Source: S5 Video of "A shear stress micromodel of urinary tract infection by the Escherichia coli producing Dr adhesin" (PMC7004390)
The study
The authors pass fluorescent E. coli carrying Dr fimbriae (Dr+) through a parallel-plate flow chamber, over bladder T24 cells or over human type IV collagen, and test how fluid shear stress affects bacterial adherence.

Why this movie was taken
It compares dishes coated with different amounts of type IV collagen, a basement membrane component that Dr fimbriae can bind. There are no host cells here. The bacteria are a laboratory K-12 derivative (AAEC191, no type 1 pili) making Dr fimbriae and GFP (green) from plasmids, suspended in buffer with BSA at OD600 0.1. Three panels show coating solutions of 20 µg/ml (top left), 2 µg/ml (top right) and 0.2 µg/ml (bottom left); the bottom right holds only a text label. Shear stress is 0.01 pN/µm² in all. The exposure was chosen so that floating bacteria blur and surface-bound ones appear as spots. 10x widefield fluorescence; 16 min of flow, played 20-fold faster. Scale bars 50 µm. Flow direction is not stated.

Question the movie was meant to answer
Does the collagen coating concentration affect how bacteria accumulate on the surface over time at this shear stress, and if so, how?

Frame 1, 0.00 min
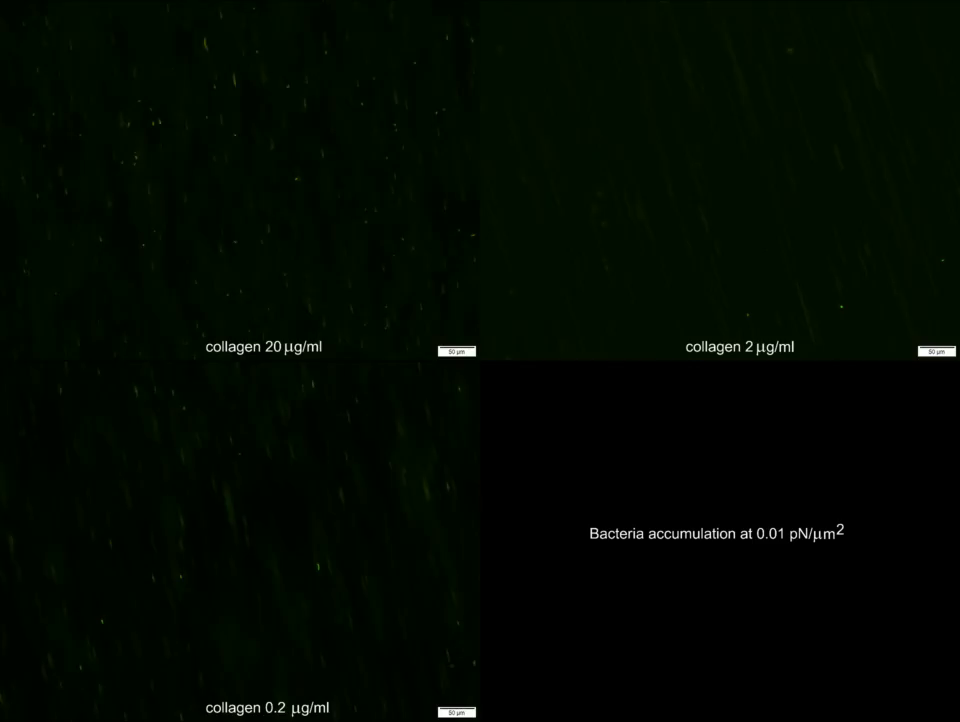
The system is a bacterial capture assay: suspended E. coli flow over a surface whose only deliberate ligand is type IV collagen. Each GFP-filled cell carries Dr fimbriae, which in other work are flexible polymers of the DraE subunit that bind the collagen's 7S domain. With no type 1 pili and no host cells, Dr fimbriae–collagen bonds should be the main specific attachment, while BSA should limit nonspecific sticking. A bacterium must settle or drift to the wall, form a bond and hold it against drag. At 0.01 pN/µm² drag is weak, so delivery and ligand density probably limit capture more than bond rupture does. The experiment asks whether denser coating makes each encounter likelier to end in arrest.

At present most bacteria are still in transit, smeared into parallel streaks. The 20 µg/ml surface already holds scattered compact spots, probably arrested cells, among short streaks of slow, near-wall cells. The 2 µg/ml surface has only a few spots beneath long, faint streaks, suggesting faster cells higher in the flow. The 0.2 µg/ml surface has many short streaks but few spots, so cells are reaching the wall region largely without stopping. These unequal starts may reflect coating or arrival time, so later gain matters more than this count.

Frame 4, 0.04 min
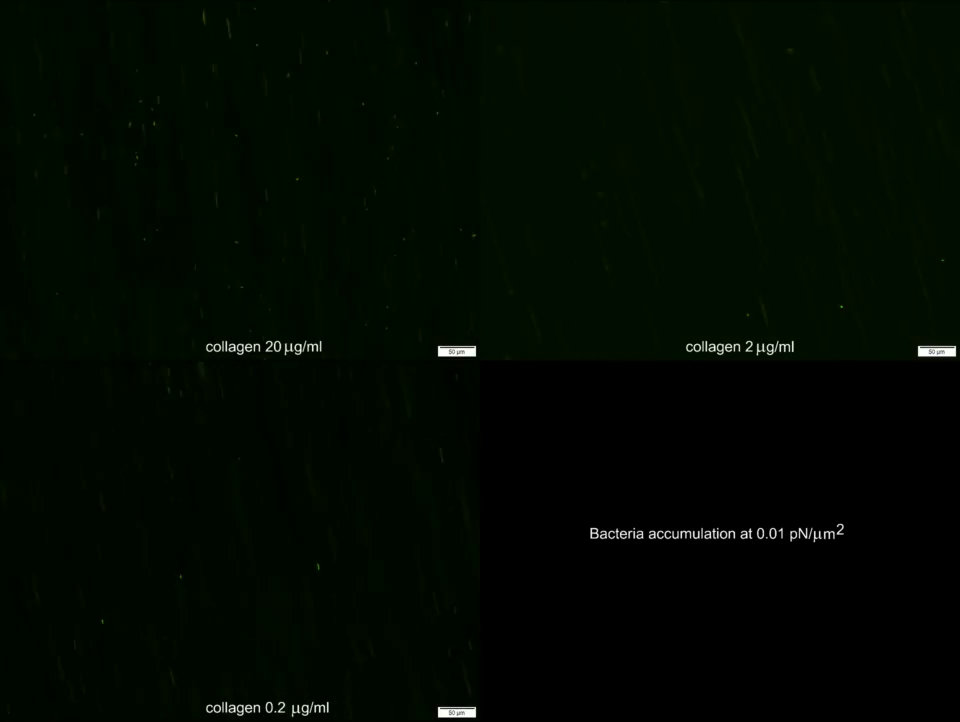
Over about 2.4 seconds, flow separates held bacteria from those merely passing near the wall, and no surface shows a clear net gain. On 20 µg/ml collagen, a subset of compact cells stays in place, including a small cluster. Many other spots and short streaks have gone, so the first note probably overcounted arrested cells there. A few cells also hold position on 2 and 0.2 µg/ml, which shows that even sparse coating, or some nonspecific sticking, can retain a bacterium briefly.

On the 20 and 0.2 µg/ml surfaces, the remaining moving cells draw longer, fainter streaks than before, as they already did on 2 µg/ml. Flow is probably still rising to its set speed there, so the earlier short streaks need not mean slow travel near the wall. Alternatively, weakly tethered cells may have let go, but the frames cannot separate release from cells that were never bound. The stationary cells now give a better baseline for judging capture.

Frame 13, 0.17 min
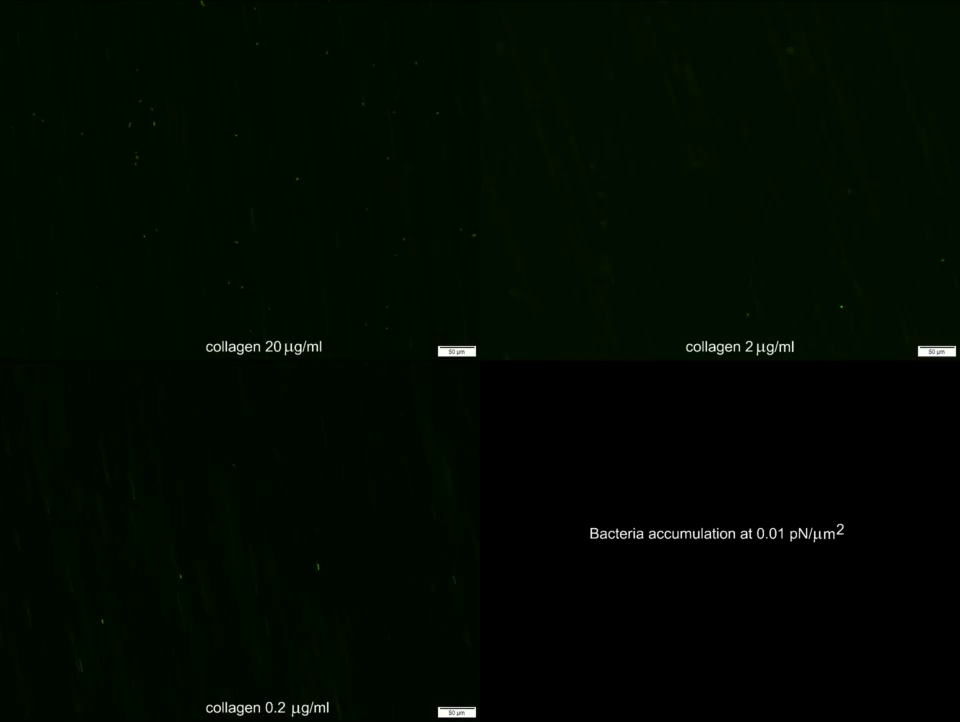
The bacteria already attached are staying attached: over about 8 seconds, most compact cells on 20 µg/ml collagen keep their positions, including members of the small cluster. The same three sharp cells persist on 2 µg/ml, as do the three brightest on 0.2 µg/ml. At this stress, drag on an E. coli-sized body should be only a few tenths of a piconewton. That is probably too little to pull apart a fimbria–ligand bond quickly, so even a few bonds, or nonspecific contact on the sparse coating, could hold a cell.

New capture is slow by comparison. Perhaps five bacteria join the 20 µg/ml surface and none joins 0.2 µg/ml. On 2 µg/ml several further cells also sit still but are blurred by defocus, so its gain cannot be counted. The passing cells on 20 µg/ml now leave mostly faint traces, which fits the flow settling and the slow near-wall cells clearing. With retention similar on all three coatings so far, any collagen effect should show mainly in how often cells arrest.

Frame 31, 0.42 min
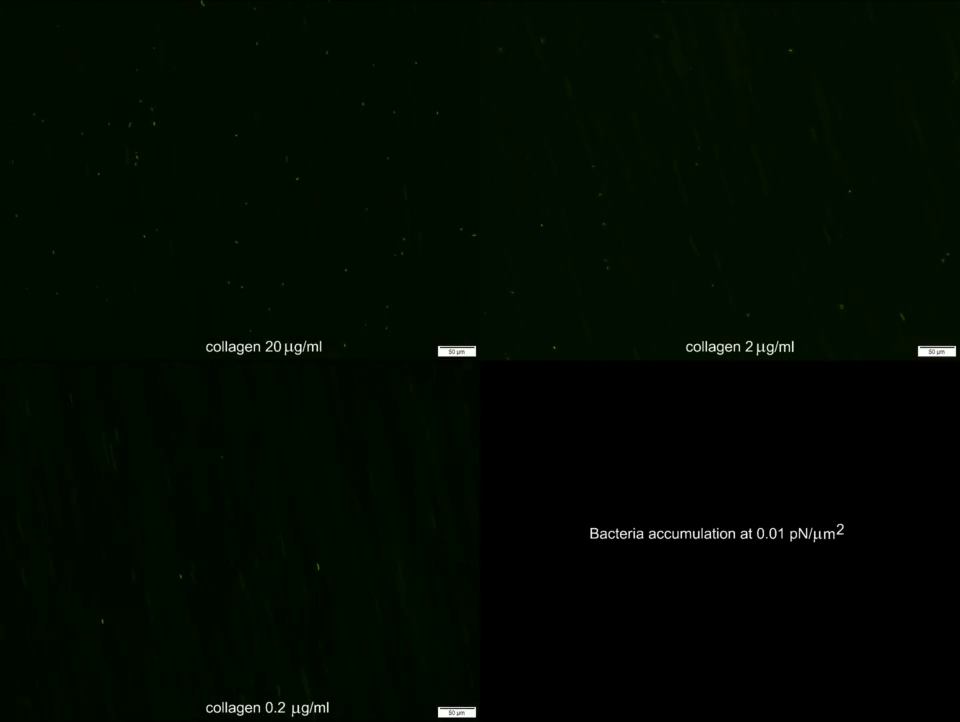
Capture now separates the coatings. Over about 15 seconds, roughly ten new bacteria stop on 20 µg/ml collagen, scattered singly among earlier cells that nearly all stay put. The 2 µg/ml surface gains a similar number, including a close pair. On 0.2 µg/ml, the same three cells hold and only one faint newcomer remains stationary, although many streaks show bacteria still passing.

Since cells persist on all three surfaces, the difference lies in how often an encounter ends in arrest, as expected. Denser collagen probably puts a binding site within a fimbria's reach more often during each brief wall contact. The similar gain on the two denser coatings could mean ligand is already ample at 2 µg/ml, leaving delivery as the limit, but counts are small and local supply may differ. Several 2 µg/ml cells were already present as blurred spots at 0.17 min, so sharper focus may inflate its apparent gain.

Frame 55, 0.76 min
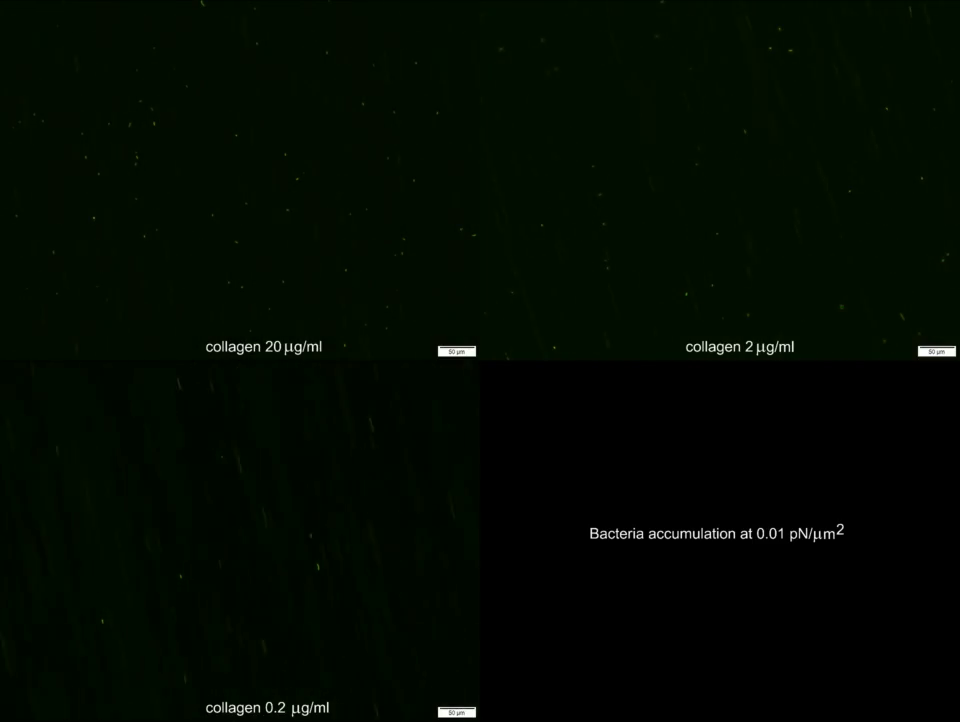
Capture continues on the two denser coatings and barely happens on the sparsest. Over about 20 seconds, roughly six to ten more bacteria arrest on 20 µg/ml collagen and a similar number on 2 µg/ml, while nearly all earlier cells stay put. The newcomers land mostly in open areas, so free collagen is still plentiful and attached bacteria are probably not yet blocking sites.

On 0.2 µg/ml, the same three bright cells and the faint fourth remain. A new compact cell appears only now, so it may be arresting or simply passing. Meanwhile, several bacteria cross this surface as short, fairly sharp streaks, which suggests slow travel close to the wall. Supply therefore does not explain the poor capture: these cells probably meet too few collagen sites to bond before being carried on. The 20 µg/ml surface gains cells with fewer visible passers, hinting at more efficient capture than on 2 µg/ml, though focus and local supply could also differ.

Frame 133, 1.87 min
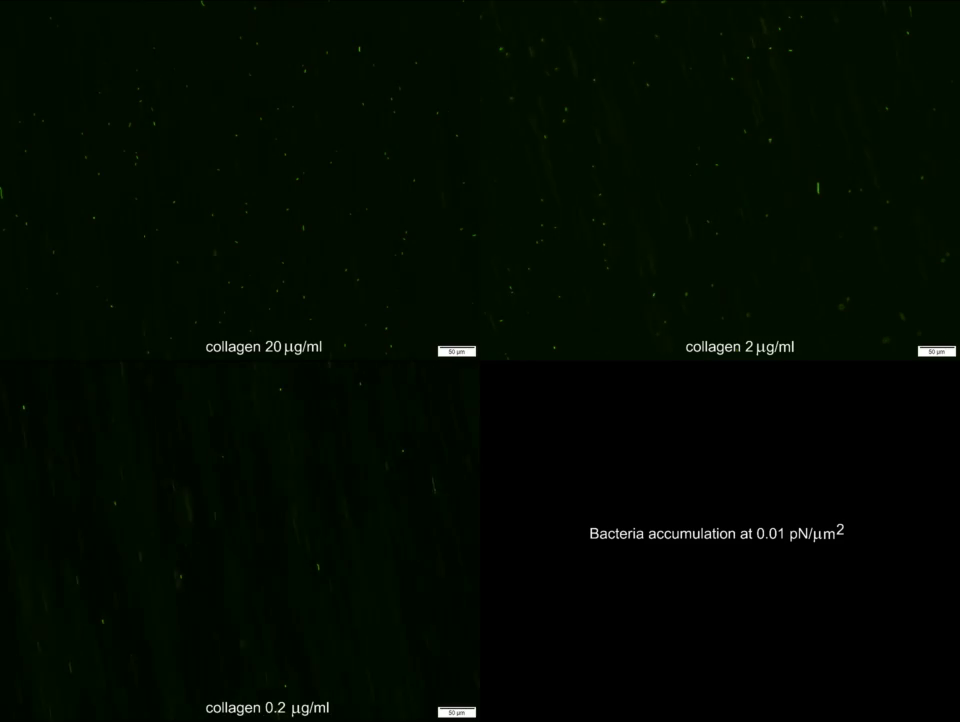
Collagen capture continues at a roughly steady pace on the denser coatings, and a slow trickle is now clear on the sparsest. Over about 67 seconds, roughly 40 bacteria arrest on 20 µg/ml collagen and about as many on 2 µg/ml. That is at least as fast as before, so neither surface appears to be saturating, and nearly all earlier cells hold.

On 0.2 µg/ml, the earlier four remain and six or seven newcomers arrive singly and stay. Sparse collagen therefore probably makes arrest rare without noticeably weakening retention, though nonspecific sticking could contribute. The compact cell there at 0.76 min crept on along the flow without stopping, so it was passing or only weakly slowed by the surface.

A cell about 15 µm long also arrests on 2 µg/ml and holds for nearly a minute. It is probably a filament or short chain, whose longer surface could form more fimbria–collagen bonds to offset its greater drag.

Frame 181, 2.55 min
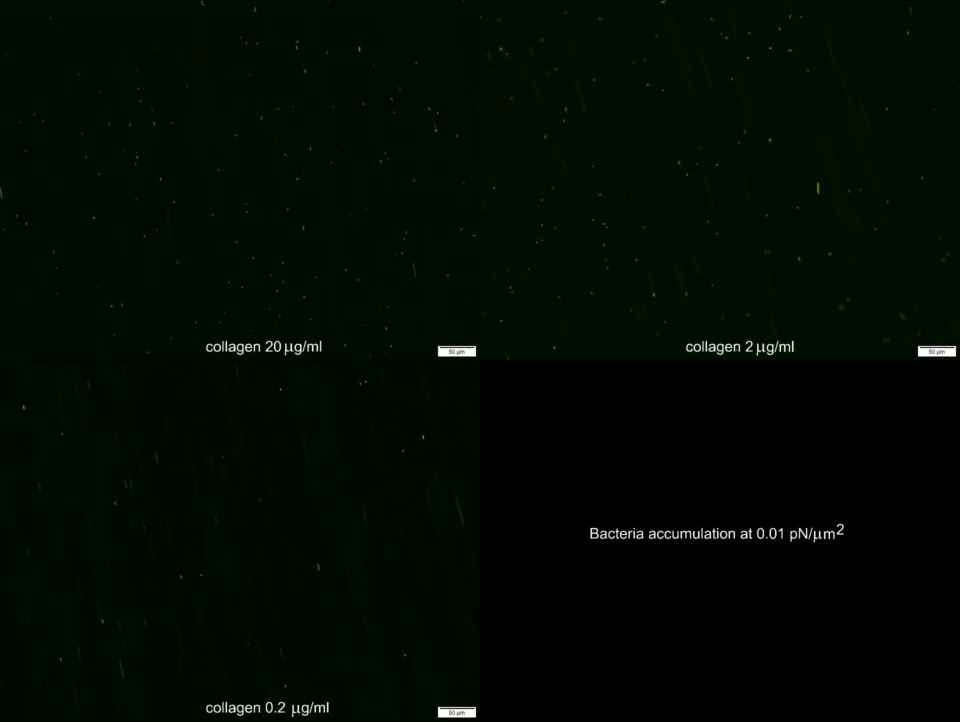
All three surfaces keep accumulating bacteria, and the sparsest still catches only a trickle. On 0.2 µg/ml collagen, about six cells join over 41 seconds, much as in the previous interval given such small numbers. They stop individually and then hold, while the earlier cells all stay. One newcomer stops within about 10 µm of an attached cell, perhaps on a collagen-rich patch or by chance.

The 20 and 2 µg/ml surfaces each gain a little over 20 bacteria, close to their earlier pace, and most earlier cells persist, including the long cell on 2 µg/ml. On 20 µg/ml, a slightly curved filament about 20 µm long slows and arrests at about 2.35 min and then holds, lying nearly along the flow. Neither denser surface is visibly filling up. Meanwhile many cells still stream past on 0.2 µg/ml, consistent with a low chance of binding per wall encounter rather than weak holding.

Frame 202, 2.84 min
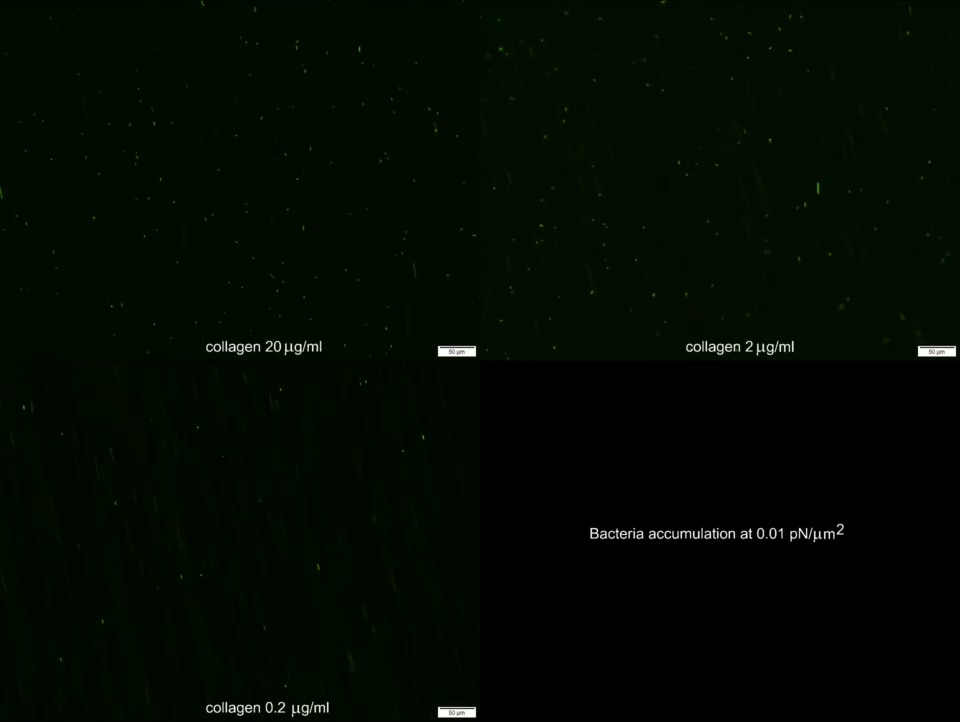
Arrest remains rare on the sparsest collagen: over about 17 seconds, only one clear newcomer stops on 0.2 µg/ml, in an open area, and holds through the last several seconds. The earlier attached cells there keep their places while many others stream past. One compact cell seen at 2.55 min is gone; it was probably passing.

The 20 and 2 µg/ml surfaces each gain about six or seven cells, in line with their earlier pace, and nearly all attached bacteria stay. On 20 µg/ml, the curved filament holds position, lying nearly parallel to the passing streaks, as does the long cell on 2 µg/ml. Drag probably keeps such cells aligned with flow, whether they are bonded along their length or at one end.

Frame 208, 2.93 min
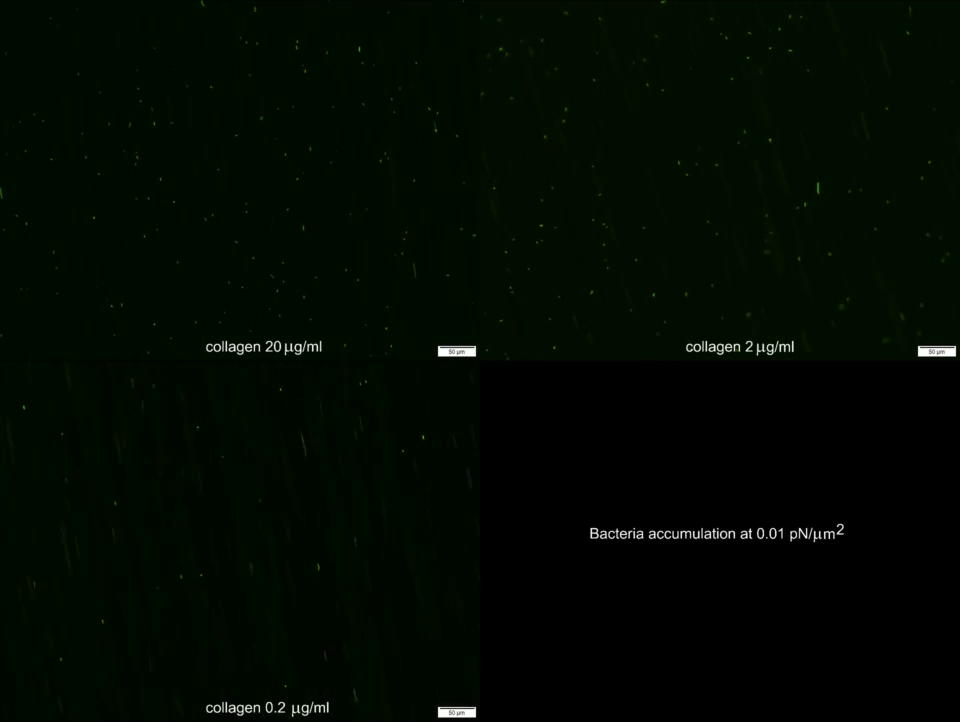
All three surfaces keep nearly all their attached bacteria over about 5 seconds. Two or three new cells arrest on 20 µg/ml collagen and about two on 2 µg/ml, as expected at the established pace, and none on 0.2 µg/ml. The few compact cells that change on 0.2 µg/ml are not held from moment to moment, so they are probably passing.

This interval also shows one cell passing without capture. On 0.2 µg/ml, what is probably a single bacterium travels roughly 200 µm along the streak direction and passes within about 15 µm of an attached elongated cell, which stays put. Its speed is roughly 40 µm/s. At this shear stress in a water-like buffer, that would place it about 4 µm above the wall, probably beyond the reach of its fimbriae. Some of the streaming cells on this surface are therefore not true encounters with collagen. Counting every passer as a missed binding chance, as earlier notes tended to, overstates how inefficient the sparse coating is.

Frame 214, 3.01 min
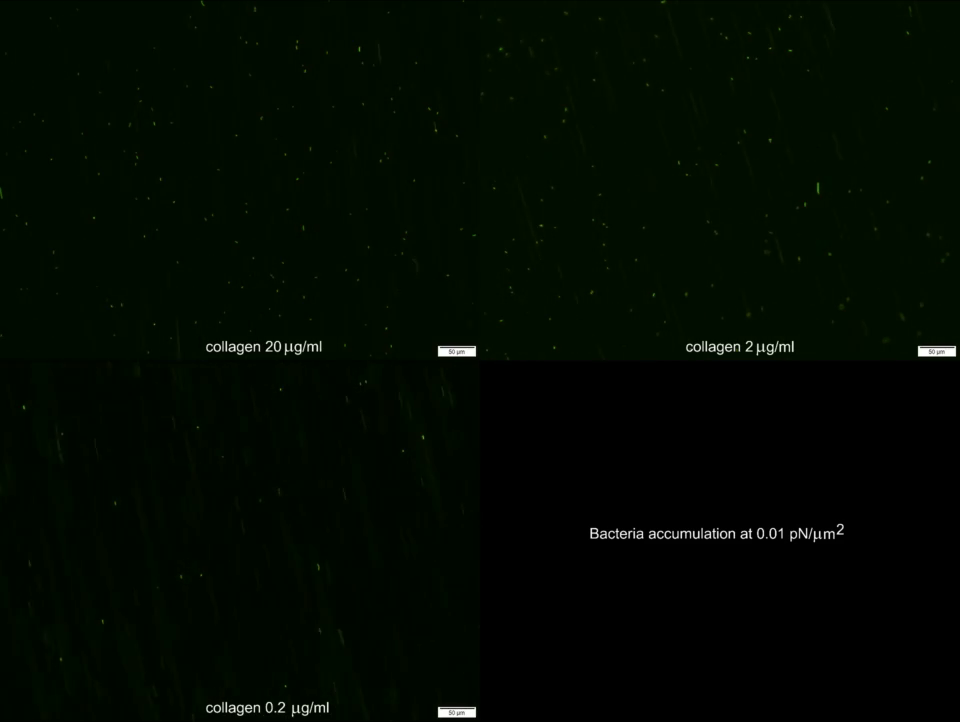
A filament on 20 µg/ml collagen loses its grip. The roughly 20 µm curved cell, held still until about 2.97 min, bends sharply, dims and starts to slide downstream. Its leading end turns aside while part of the body lags, as if some bonds let go before others. Even on dense collagen, a long cell with more drag can slip, so its hold was less secure than its earlier stillness implied. Other attached bacteria hold on all three surfaces. Over these 5 seconds about three cells arrest on 20 µg/ml and about four on 2 µg/ml, but none on 0.2 µg/ml.

The near-wall traffic on 0.2 µg/ml includes cells slow enough to be meeting the surface. Two compact bacteria creep some 35 to 40 µm along the streak direction, at roughly 7 to 8 µm/s and slowing, and neither stops. Others travel the same way at 10 to 20 µm/s. At this shear, the slower pair should lie within about a micrometre of the wall, probably within fimbrial reach, so they are plausible failed encounters. Sparse collagen probably offers too few sites along their path, although brief bonds that slow a cell without stopping it would look similar.

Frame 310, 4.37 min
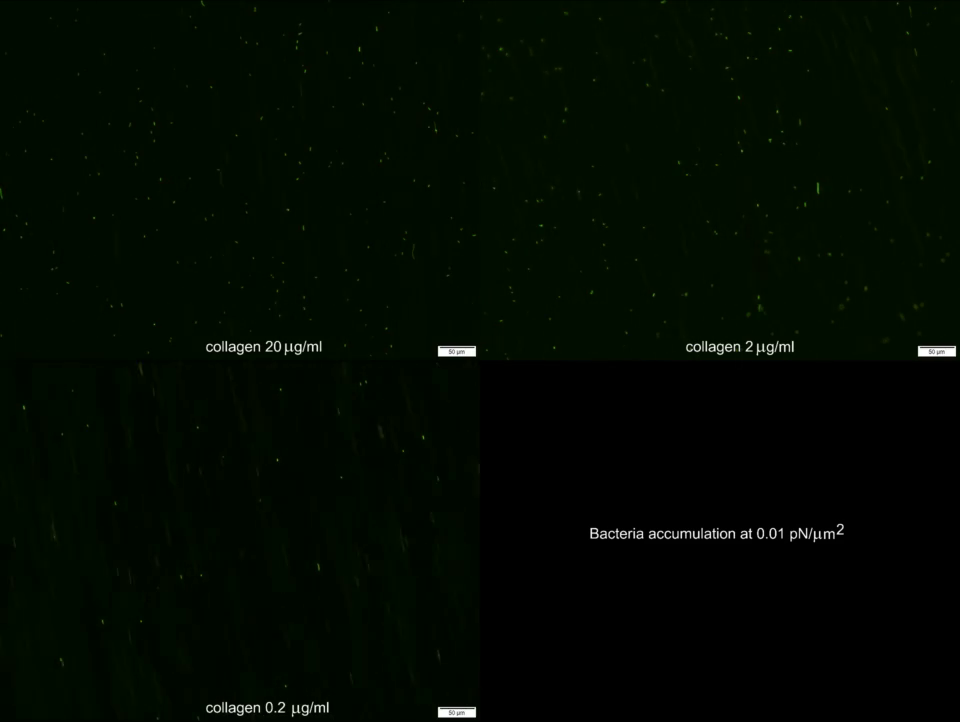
Capture continues one bacterium at a time on all three collagen coatings. On 0.2 µg/ml, five cells arrive over about 82 seconds, two early and three late, and stay, while the bright earlier cells all hold. They settle tens of micrometres from their neighbours, so delivery from the flow, not division, explains the gain.

The 20 and 2 µg/ml surfaces each gain about 35 cells, with little visible loss, so capture is still about seven times faster there. The tenfold step between them makes little difference, whereas the next tenfold dilution cuts capture sharply. Probably collagen adsorption to the dish, or its supply of reachable fimbrial sites, is near its effective maximum by 2 µg/ml. Delivery would then set the pace; single fields could still hide a modest difference.

On 20 µg/ml, the filament that had come loose re-arrests within about 3 seconds, some 25 µm downstream, with a different curve, and then stays put. Its slip was therefore a short loss of grip on a surface rich enough in sites to catch it again almost at once.

